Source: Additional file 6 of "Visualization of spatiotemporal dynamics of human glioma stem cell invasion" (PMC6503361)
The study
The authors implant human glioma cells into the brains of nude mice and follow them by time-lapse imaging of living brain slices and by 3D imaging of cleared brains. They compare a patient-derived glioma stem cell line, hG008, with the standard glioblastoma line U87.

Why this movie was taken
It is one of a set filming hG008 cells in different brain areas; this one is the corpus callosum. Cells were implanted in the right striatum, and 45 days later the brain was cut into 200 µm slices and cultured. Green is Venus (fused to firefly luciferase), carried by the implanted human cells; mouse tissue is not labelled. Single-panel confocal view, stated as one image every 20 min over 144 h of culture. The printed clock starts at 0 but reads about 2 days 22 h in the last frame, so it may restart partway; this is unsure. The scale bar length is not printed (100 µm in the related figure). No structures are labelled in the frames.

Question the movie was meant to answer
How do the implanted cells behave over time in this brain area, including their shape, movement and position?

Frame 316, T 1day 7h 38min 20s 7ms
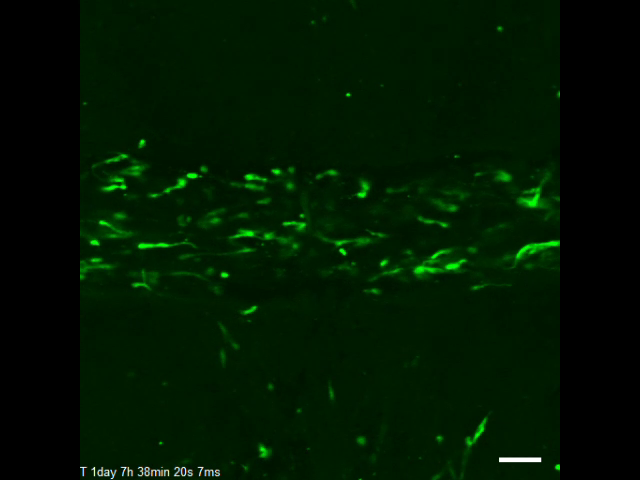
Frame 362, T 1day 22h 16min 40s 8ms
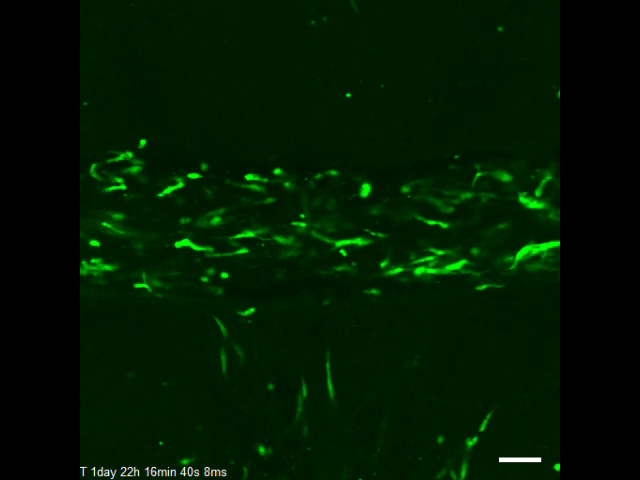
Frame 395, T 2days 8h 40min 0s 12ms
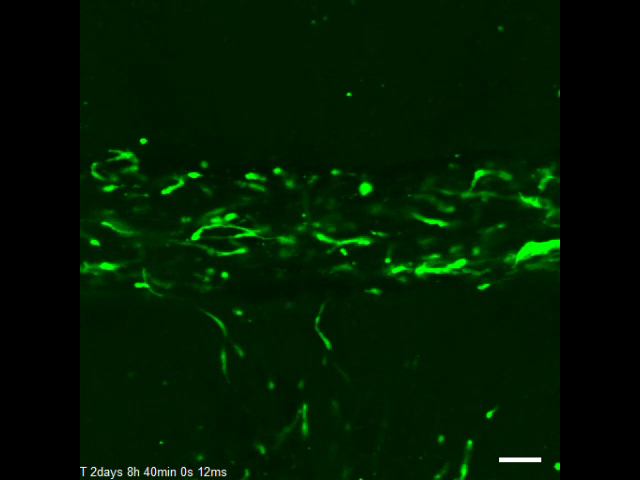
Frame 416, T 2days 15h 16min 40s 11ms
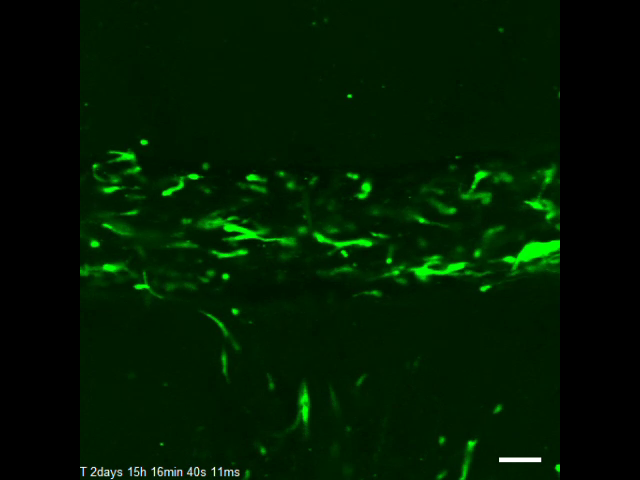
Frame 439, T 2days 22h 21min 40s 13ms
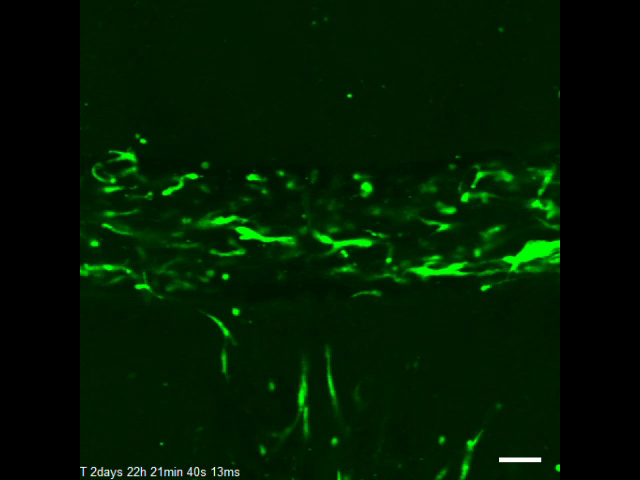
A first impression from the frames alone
Glioma cells below the tract use one shared route toward the callosum and vanish at the same point on its lower margin. Seen: a streak just under the lower margin draws its far end up to a small spot there and fades by about 47 h of the second run. A later spindle advances nearly two scale bars, shortens to a spot at the same place and blurs at about 62 h. Two deeper cells then advance in the same direction and do not reach the tract. All these cells lie across the callosal axis. Inference: a pre-existing guide, such as a vessel, perivascular space or separate fibre bundle, leads to a portal out of the focal plane. Glioma is known to use vessels and white matter as tracks, but this movie labels neither. Reuse of one exit point could also mean that a pioneer cell opens the path.

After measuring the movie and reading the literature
Two tumour cell signals reuse one hidden path
In one brain slice, two human glioma signals about 16 hours apart traced the same short curved line below the corpus callosum to within about 2 µm and disappeared at the same spot, most likely because an unseen structure such as a small vessel or fibre bundle led them out of the imaged depth.

This movie follows human glioma cells in one slice through the corpus callosum. The first reader held that cells below the tract share one route and vanish at one point. For one track this is seen; as a rule for cells below the tract it is not. Of seven cross-axis tracks or objects measured, one carries successive signals to a common point of loss; six do not join it, including one of the reader's two 'following' cells.

On that track, a thin streak appears at the callosal margin near frame 321, grows downward for about 50 µm, is drawn back up and is gone by frame 365. A brighter cell, first seen about 220 µm lower at frame 285, later sends a thin process round a bend, pulls its body after it at about 26 µm/h, and disappears at the same spot at frame 413, about 16 h after the first. Their midlines differ by 1.7 µm rms where both lay. Sliding the first curve sideways matched later signal in none of 424 other positions. A third signal takes the second cell's earlier position but does not reach the margin; it may be a sibling, because the second cell had close companions and one rounded as if dividing.

Drift, focus or splicing do not explain the losses. Leaving the imaged depth fits the smooth shortening and faint haze, but the haze is weak against general brightening, and nothing lights up inside the callosum afterwards. So entry into the tract is inferred, not seen.

The cause is untested. No vessel or fibre is labelled, no stack is published, and a search for a faint guide before arrival was negative, though an unlabelled guide would be dark. A guide already in the tissue, vessel or fibre bundle, remains the most likely. A path opened by the first user is not excluded for the top 50 µm. The first signal may be a process and not a cell, leaving one cell and one process.

The source paper reports perivascular and fibre-guided cells, and fast movement after division, but I found no mention of this track. The nearest work shows most glioblastoma cells entering the callosum along vessels, including across its fibres. What remains new is one measured example of repeated use, of two signals in one slice. The authors' z-stacks with CD31 and neurofilament staining would decide.

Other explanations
1. Path made by an earlier user. For: C sits where B had been; the authors mention corridors through matrix. Against: A used only the top 50 µm and B took the lower part first. But A could have opened that top 50 µm for B, and no untravelled control exists. 15-20%; not excluded.
2. A is a process of an out-of-plane cell that probed and withdrew. For: it grew from and returned to one point; dim (peak 63, B 222). About 45%. It would make the count '1 cell and 1 process', and is compatible with a guide.
3. A and B, or B and C, are parts of the same lineage or linked cells, so reuse is not independent. For: gap and rounding. B and C about 50%; A and B about 10%.
4. Death in place. Against: smooth rear retraction, no visible debris; no stack to settle it. About 7%.
5. Focus drift or splice. Against: neighbours stay sharp, drift about 1 px, no jump. Under 3%.
6. Chance overlap. Against: 0 of 424 sideways positions match. Under 5%; but this track was picked out after viewing.
7. Speed of B is the post-division rebound of the paper: 0.007-0.010 µm/s against about 0.0065 in Fig. 3c. About 50%; explains timing, not route.

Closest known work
Nearest: PMC11387418 (passages read), 3-photon imaging in living mice: on average 60% of glioblastoma cells entering the callosum use vessels, and vascular routes allow movement orthogonal to the fibres. Same: entry across the fibre axis. Differs: labelled vessels, entry from cortex above, and successive users of one route not in the passages read.
PMC6818150 (passages read): U251 in mouse slices follow vessels, not white matter tracts. Same: slice and cross-tract movement. Differs: no successive reuse in the passages read.
PMC6503361 (source, opened).
PMC5602046, PMC7017006 (search abstracts only): perivascular invasion, collective strands.
What is left as new: one measured example of two signals, 16 h apart, on one line with a common loss point. Leader/follower searches found no direct report, but were few.

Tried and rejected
- Faint guide along the path before arrival: negative in 3 epochs. The fourth epoch (frames 276-320) shows +0.86 on the lower part, but B is already there.
- C against B over the late window: rms 10 px because the x=305 bundle entered the window; repeated against B's earlier position.
- Re-occupation measure: failed on two movies through extra jumps, rerun before frame 348; positive everywhere, confounded by wobble.
- Emergence inside the callosum above the exit: no rise at y=288 after either loss, so arrival in the tract is not shown.
- Convergence of the other six tracks on the exit: not seen.
- Perpendicular route in the cleared callosum volume: none identified by eye.

